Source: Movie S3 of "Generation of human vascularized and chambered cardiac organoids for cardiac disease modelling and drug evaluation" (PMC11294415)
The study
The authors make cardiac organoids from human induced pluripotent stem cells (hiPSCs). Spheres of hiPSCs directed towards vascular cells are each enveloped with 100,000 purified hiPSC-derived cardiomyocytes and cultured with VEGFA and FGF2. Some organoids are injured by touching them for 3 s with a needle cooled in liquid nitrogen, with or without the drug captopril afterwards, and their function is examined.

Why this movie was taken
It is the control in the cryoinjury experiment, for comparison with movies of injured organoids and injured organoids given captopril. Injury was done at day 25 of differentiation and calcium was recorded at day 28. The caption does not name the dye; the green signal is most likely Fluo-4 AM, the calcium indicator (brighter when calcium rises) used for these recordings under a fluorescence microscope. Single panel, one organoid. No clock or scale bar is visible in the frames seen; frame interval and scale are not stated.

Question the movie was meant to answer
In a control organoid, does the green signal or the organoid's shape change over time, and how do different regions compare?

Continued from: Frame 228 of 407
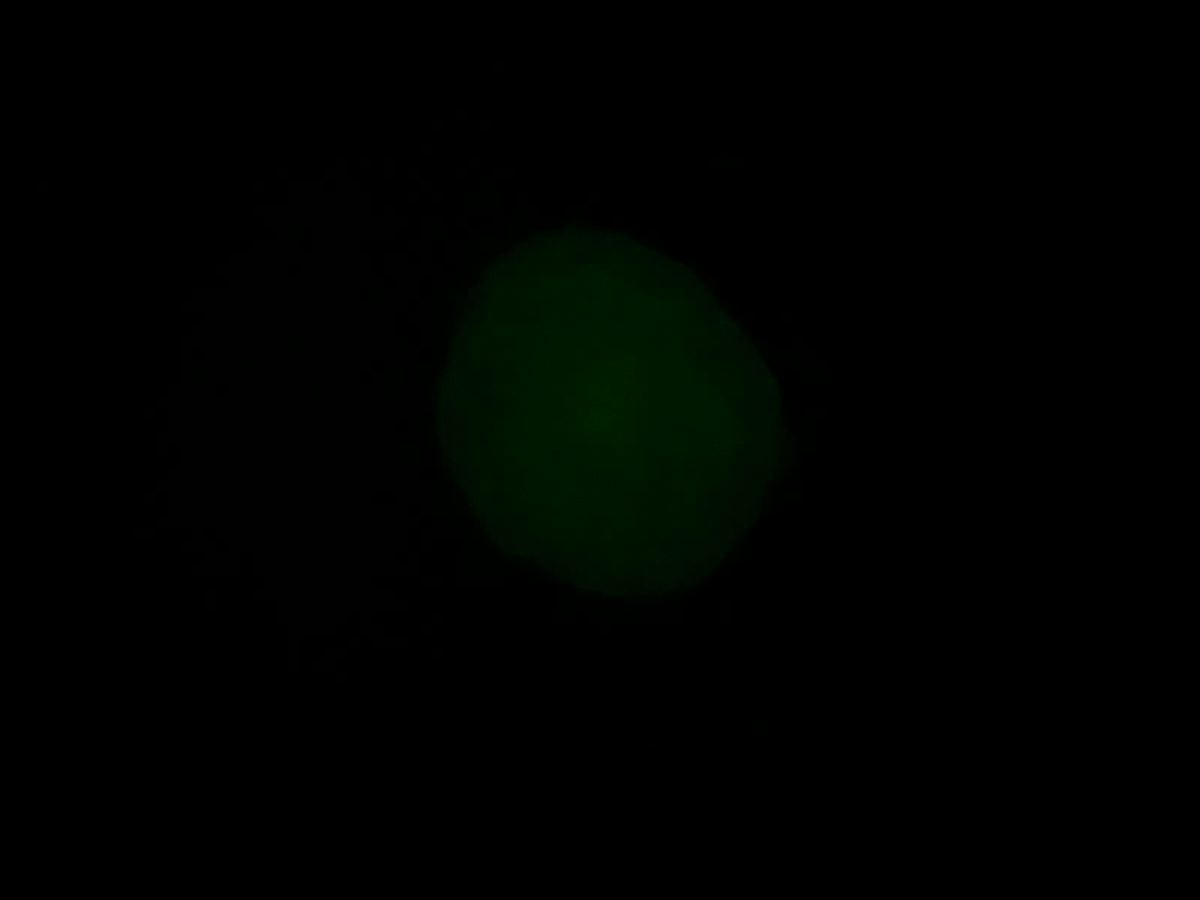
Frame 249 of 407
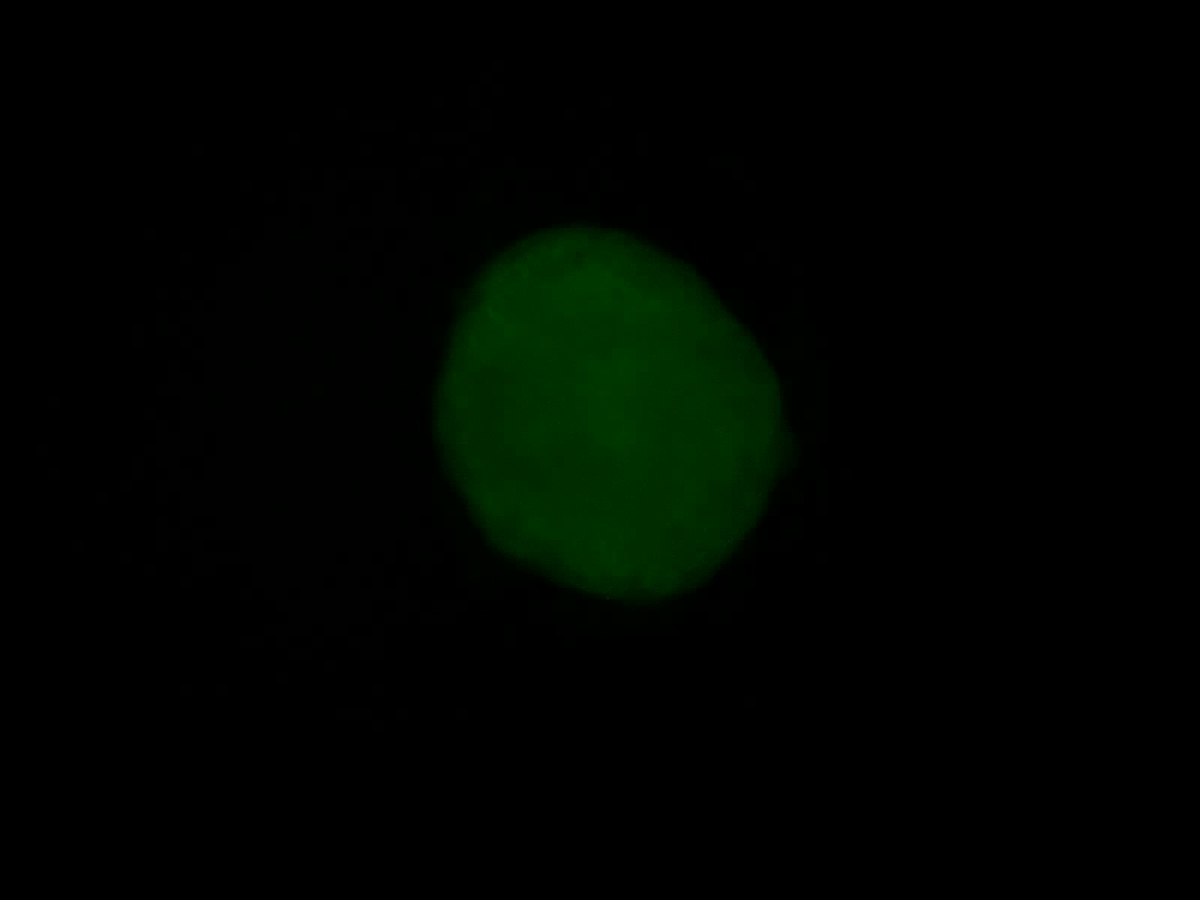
The cardiomyocytes have fired an eighth spontaneous beat and are already removing its calcium. They rest through frame 238, then the indicator is moderately raised across the whole organoid at frame 239, several-fold brighter by frame 242 and highest at frames 244–245. The beat follows the seventh by about 34 frames, slightly longer than the four intervals before it, a small wobble like the one before the third beat rather than a drift.

Frames 239–241 are one held image, so the rise is not truly stretched: calcium climbs from that partly raised level to its maximum in about four frames, as in other beats. The side opposite the bulge is again ahead early in this rise. About half the brightness is gone by frame 249, which a held image also makes look more sudden than it was. Release is thus quick and removal slower, as before.

The bright end, spots and small bulge respond again. A small dim patch within the bright end may hold fewer cardiomyocytes or less dye. No sector is silent, and contraction remains unclear.

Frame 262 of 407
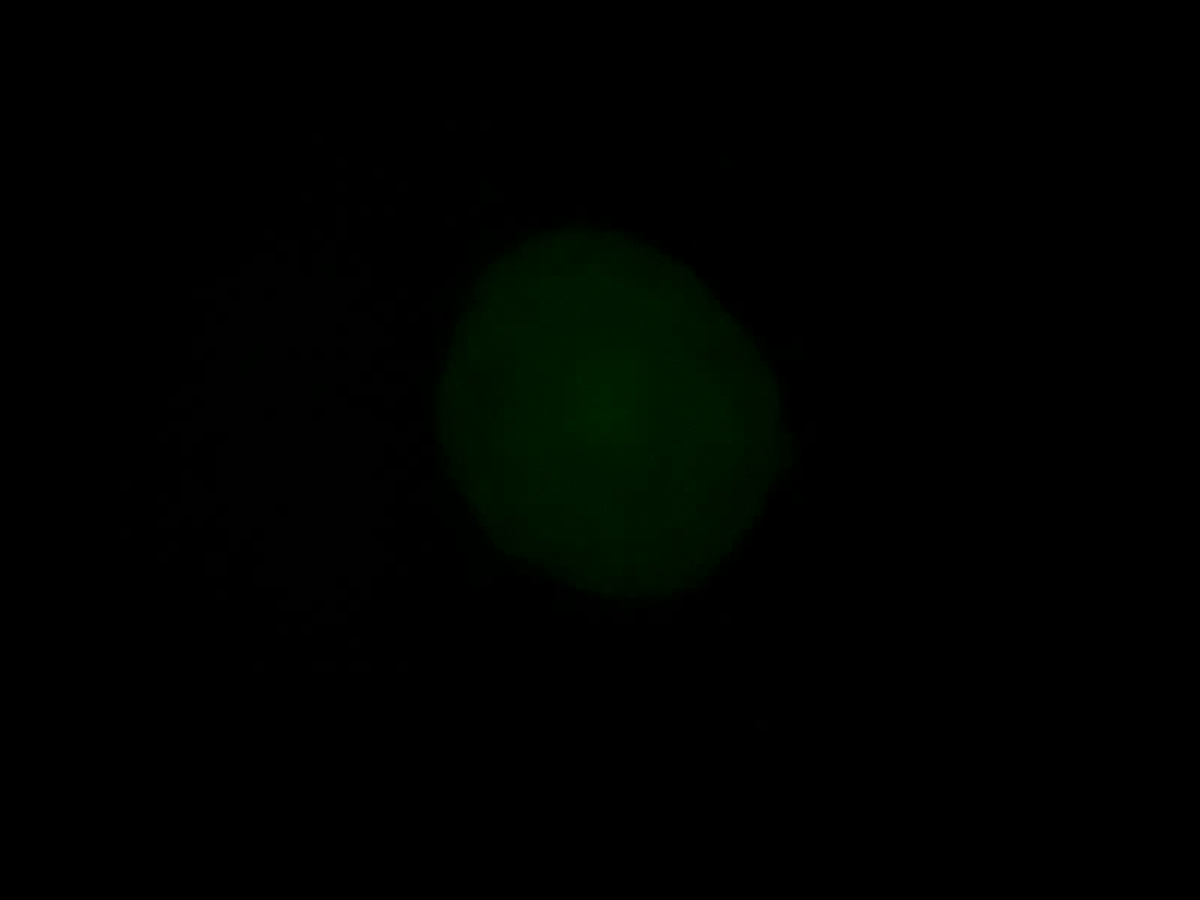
The cardiomyocytes have cleared most of the eighth beat's calcium and are back near rest. The indicator falls steadily from frame 249 to about frame 258 and barely changes through frame 262. From the brightest level at frames 244–245, recovery again takes about 13–15 frames. The pause before this beat was slightly longer than usual, yet clearance keeps its pace, as expected if SERCA and the exchanger respond to the calcium load rather than to the timing of the beat.

At this low level calcium should be leaving troponin C, allowing the cells to relax and fill again with stored calcium, but the outline shows no clear relaxation.

The bright end loses its advantage by about frame 255, leaving the centre most prominent. The small dim patch there also becomes indistinct, which fits fewer responsive cells, although a shadow would be equally hard to see in this faint signal. No sector holds calcium, and no ninth beat has begun.

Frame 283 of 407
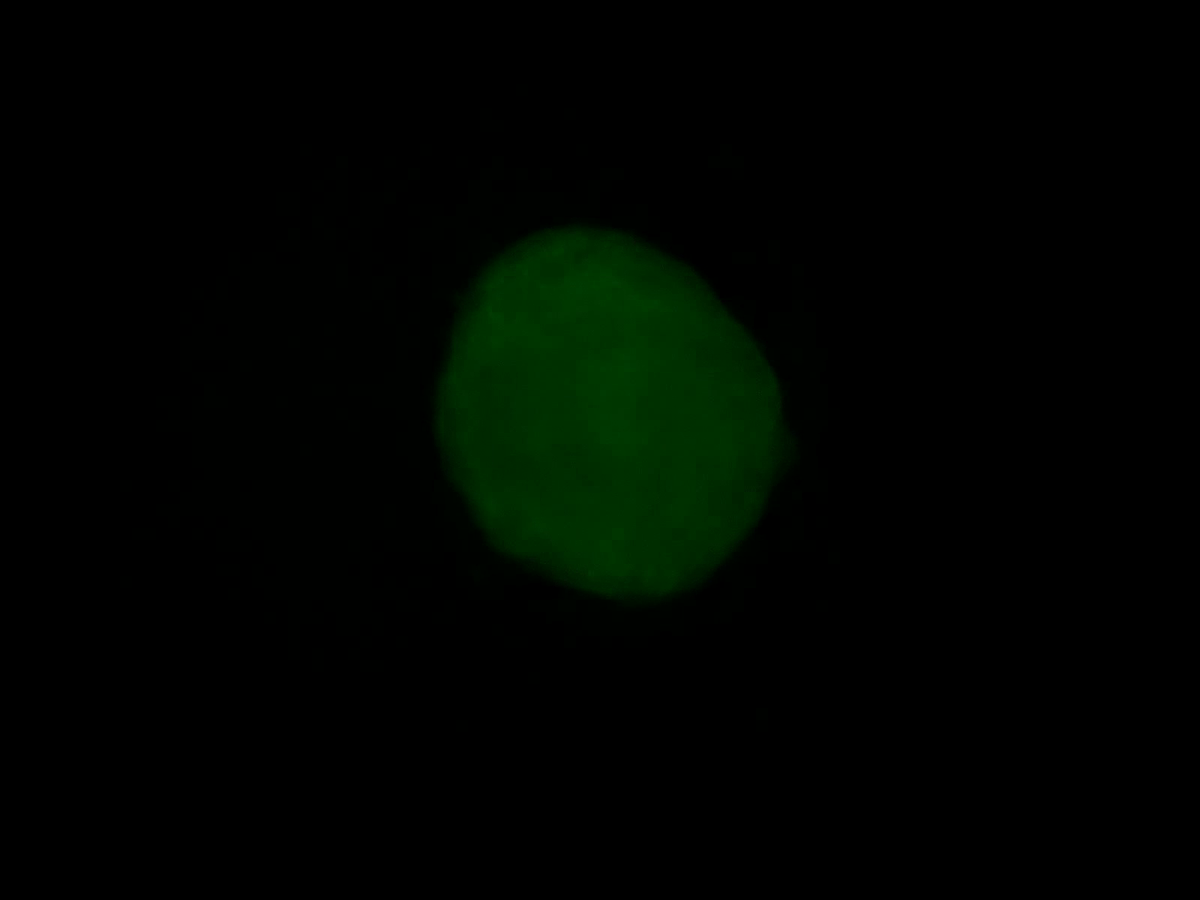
The cardiomyocytes have fired a ninth spontaneous beat and are partway through clearing its calcium. They rest through frame 272, still dimming slightly, then the indicator is modestly raised across the whole organoid at frame 273 and highest at frames 276–277. The beat follows the eighth by about 32 frames, back at the usual spacing. Early in the rise the side opposite the bulge again leads and the flank between bulge and bright end trails, so the route of excitation has stayed the same over nine beats as far as the early rises show it.

The drop at frame 279 is a held image; allowing for it, the signal falls smoothly to about half its maximum by frame 283, as SERCA and the exchanger probably work on a shrinking load.

The small dim patch in the bright end returns in the same place, which supports a fixed feature with fewer responsive cells, less dye or a shadow, rather than a passing conduction failure. It barely shifts between frames 276 and 283, so, like the outline, it shows no clear relaxation; movement may be small or along the viewing axis. No sector is silent, and the bulge responds again.

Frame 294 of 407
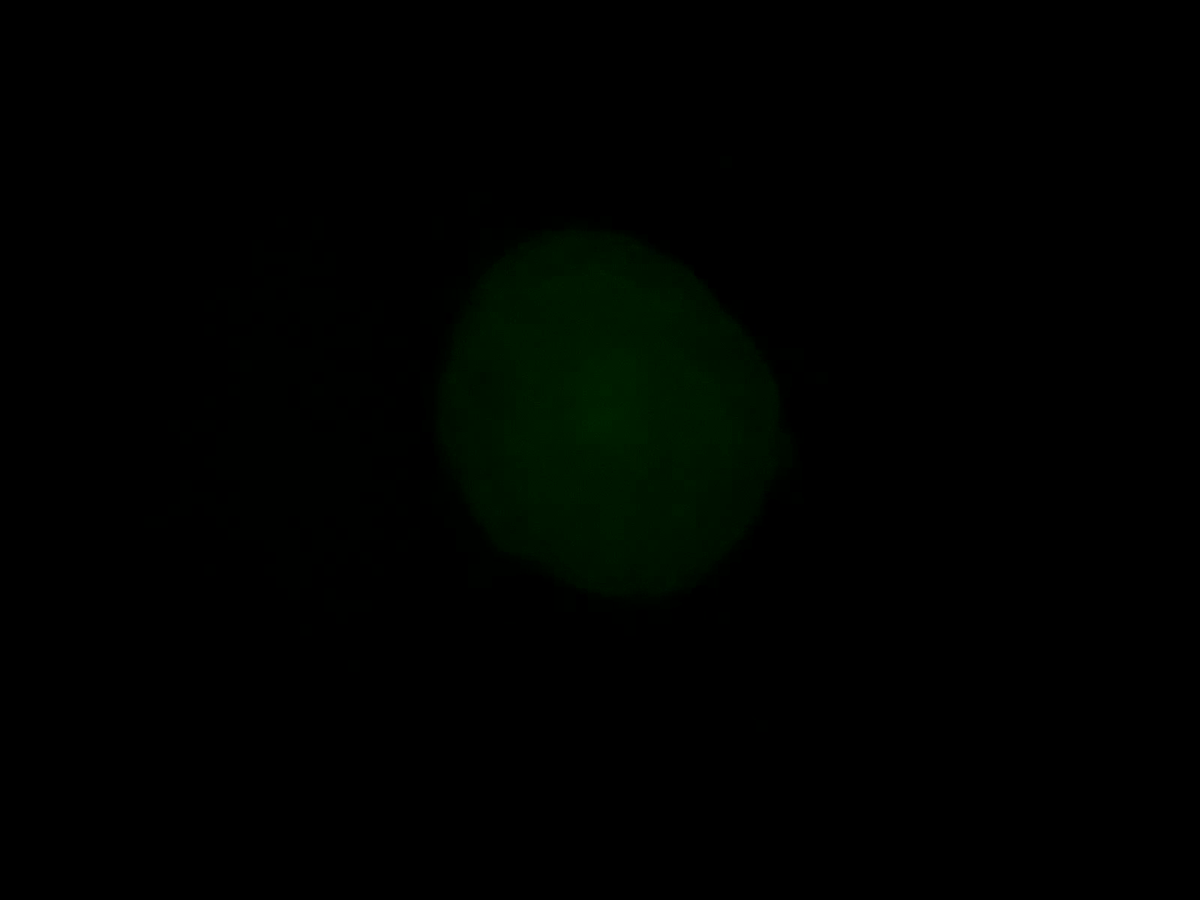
The cardiomyocytes have removed nearly all of the ninth beat's calcium and are resting again. The indicator falls steadily from frame 283 to about frame 289, then barely changes through frame 294. From the brightest level at frames 276–277, near-rest again takes about thirteen frames, so clearance, probably mainly by SERCA with help from the exchanger, shows no visible slowing after nine beats.

The quiet tail is informative too. In overloaded heart cells, the sarcoplasmic reticulum can leak calcium between beats as waves or small after-transients. Here no region brightens again once it has faded, which argues against large, tissue-wide events of that kind, although waves inside single cells would be too small and faint to see.

The bright end loses its advantage by about frame 287, leaving the centre most prominent, and the bulge fades with the body. No sector holds calcium, no tenth beat has begun, and the outline shows no clear relaxation.

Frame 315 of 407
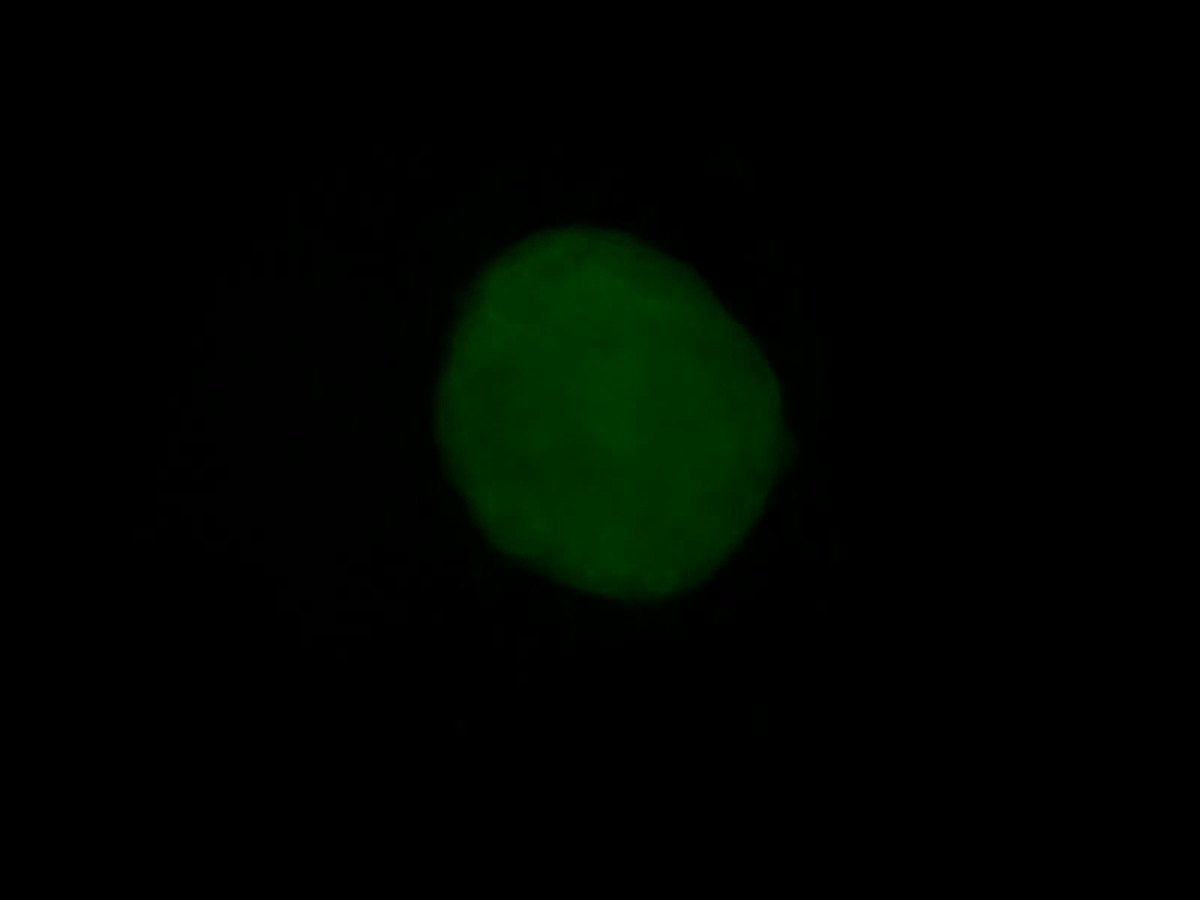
The cardiomyocytes have fired a tenth spontaneous beat and removed about half of its calcium signal. They rest through frame 304, then the indicator is modestly raised across the whole organoid at frame 305, with the side opposite the bulge slightly ahead as in earlier beats, and highest at frame 308. The beat follows the ninth by about 32 frames, so pacing still shows no drift. Another several-fold rise after the pause suggests that SERCA had refilled the sarcoplasmic reticulum enough for ryanodine receptors to release a large load again.

The rise takes about four frames, as in other beats. The signal is about a sixth below its maximum in the image held over frames 309–311, then falls smoothly to about half the maximum by frame 315, the same course as earlier beats. A brief rounded top could reflect continuing L-type entry, although dye kinetics remain possible.

The small dim patch returns in place, the bulge responds, no sector is silent, and contraction remains unclear.

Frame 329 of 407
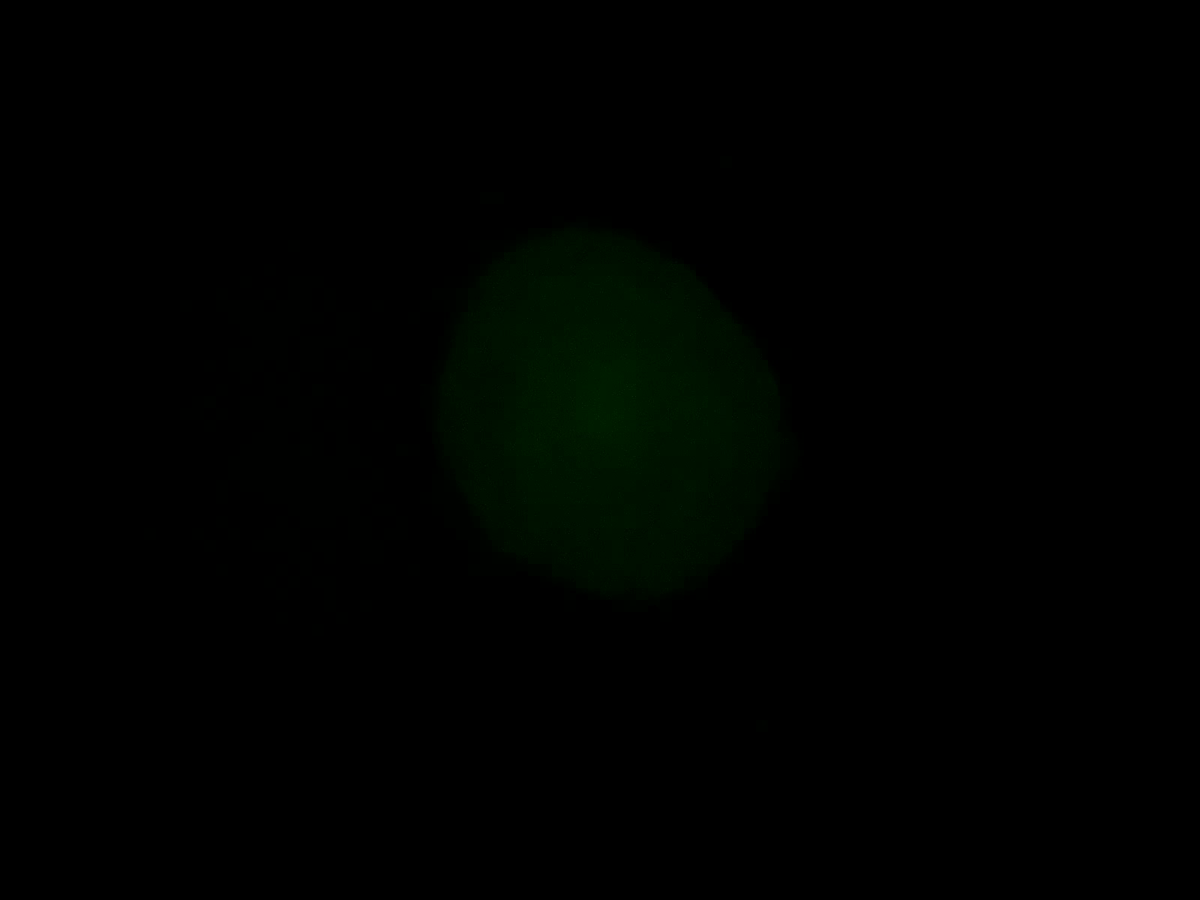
The cardiomyocytes have cleared the tenth beat's calcium and are resting again. The indicator falls steeply from frame 315 to frame 320, then only creeps down through frame 329. Near-rest comes about 12–16 frames after the maximum at frame 308, as after every earlier beat, so SERCA and the exchanger are still removing the load on the same schedule after ten beats.

The bright end loses its advantage by about frame 320, leaving the faint central glow, and the bulge fades with the body. Between beats, the vascular core shows no calcium signal of its own. Endothelial cells elsewhere can produce slow oscillations unrelated to beating, but here such signals may be absent, unlabelled or hidden beneath the muscle layer.

No sector retains raised calcium, no eleventh upstroke has begun, and the outline shows no clear relaxation.

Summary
The cardiomyocytes around the organoid's vascular core beat as one tissue, without visible stimulation. In hiPSC-derived heart cells, calcium transients need L-type entry, ryanodine-receptor release and SERCA reuptake (PMC3069979); the sodium-calcium exchanger exports the rest. The indicator, probably Fluo-4, shows twelve such cycles, with half-rise near frames 15, 45, 80, 112, 144, 176, 208, 242, 274, 306, 344 and 380. Intervals are 31–34 frames up to the tenth beat, then about 38 and 37, so pacing slows modestly at the end. The file repeats one image at every frame ending in 9, 0 and 1, which explains all the apparent pauses, steps and stretched rises. Allowing for this, each beat rises in about four frames and decays with a constant of 5.0–5.5 frames, near rest after about thirteen, with no slowing and no calcium build-up. Excitation probably spreads through gap junctions. Early in the rise, the side opposite the small bulge leads and the flank between bulge and bright end trails by about 0.2 frame. The order repeats in every beat, but no pacemaker focus is seen. Without a frame interval, none of this converts to beats per minute or conduction speed.

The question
Signal change is clear: the indicator rises about fivefold and falls, as at frames 13–32, 146–164 and 308–329. All regions rise and fall nearly together, with no silent sector. They differ in amplitude (one end is brighter and the centre stands out at rest, frames 67, 329) and slightly in timing. Density, dye, thickness or illumination could cause the amplitude differences. Amplitude does not explain the timing: equally bright regions on the two sides still differ. Shape is nearly constant: the outline's mean radius changes by well under 1% within a beat, little enough for brightness spread to explain. Fixed spots seem to move inward by about 0.2–0.3% as calcium falls, which would fit contraction trailing calcium but is near the measurement limit. This movie alone cannot show injury or captopril effects; in the injured organoid's movie one side stays much dimmer, unlike here.

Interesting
First, excitation seems to enter from the same side twelve times. A stable pacemaker region near or beyond that side is the likeliest reason. Confidence is moderate for the order, since the lag is a fraction of a frame, is not seen in the decay, and runs differently in the paper's other calcium movies, which argues against a camera effect. Confidence in a pacemaker site is low, as only one face is seen. Fast voltage-dye mapping or light-sheet calcium imaging would decide.

Second, strong calcium transients come with very little visible shortening. Immature myofilaments, movement along the viewing axis or a stiff core could explain this. I am confident that in-plane motion is small, but not of the cause. Simultaneous brightfield motion tracking and force measurement, with sarcomere staining, would help.

Third, the resting signal drifts down by roughly 10% over the movie at matched times after a beat, while the peak falls only about 5%. Simple bleaching would lower both equally, so a slightly lower resting calcium, loss of unresponsive background glow, or uneven camera response may add to it. Confidence is high for the drift, low for its meaning. A ratiometric indicator such as Fura-2 would help. The slower last two beats could reflect slower diastolic drift, cooling or light exposure; a longer recording would show whether it continues.

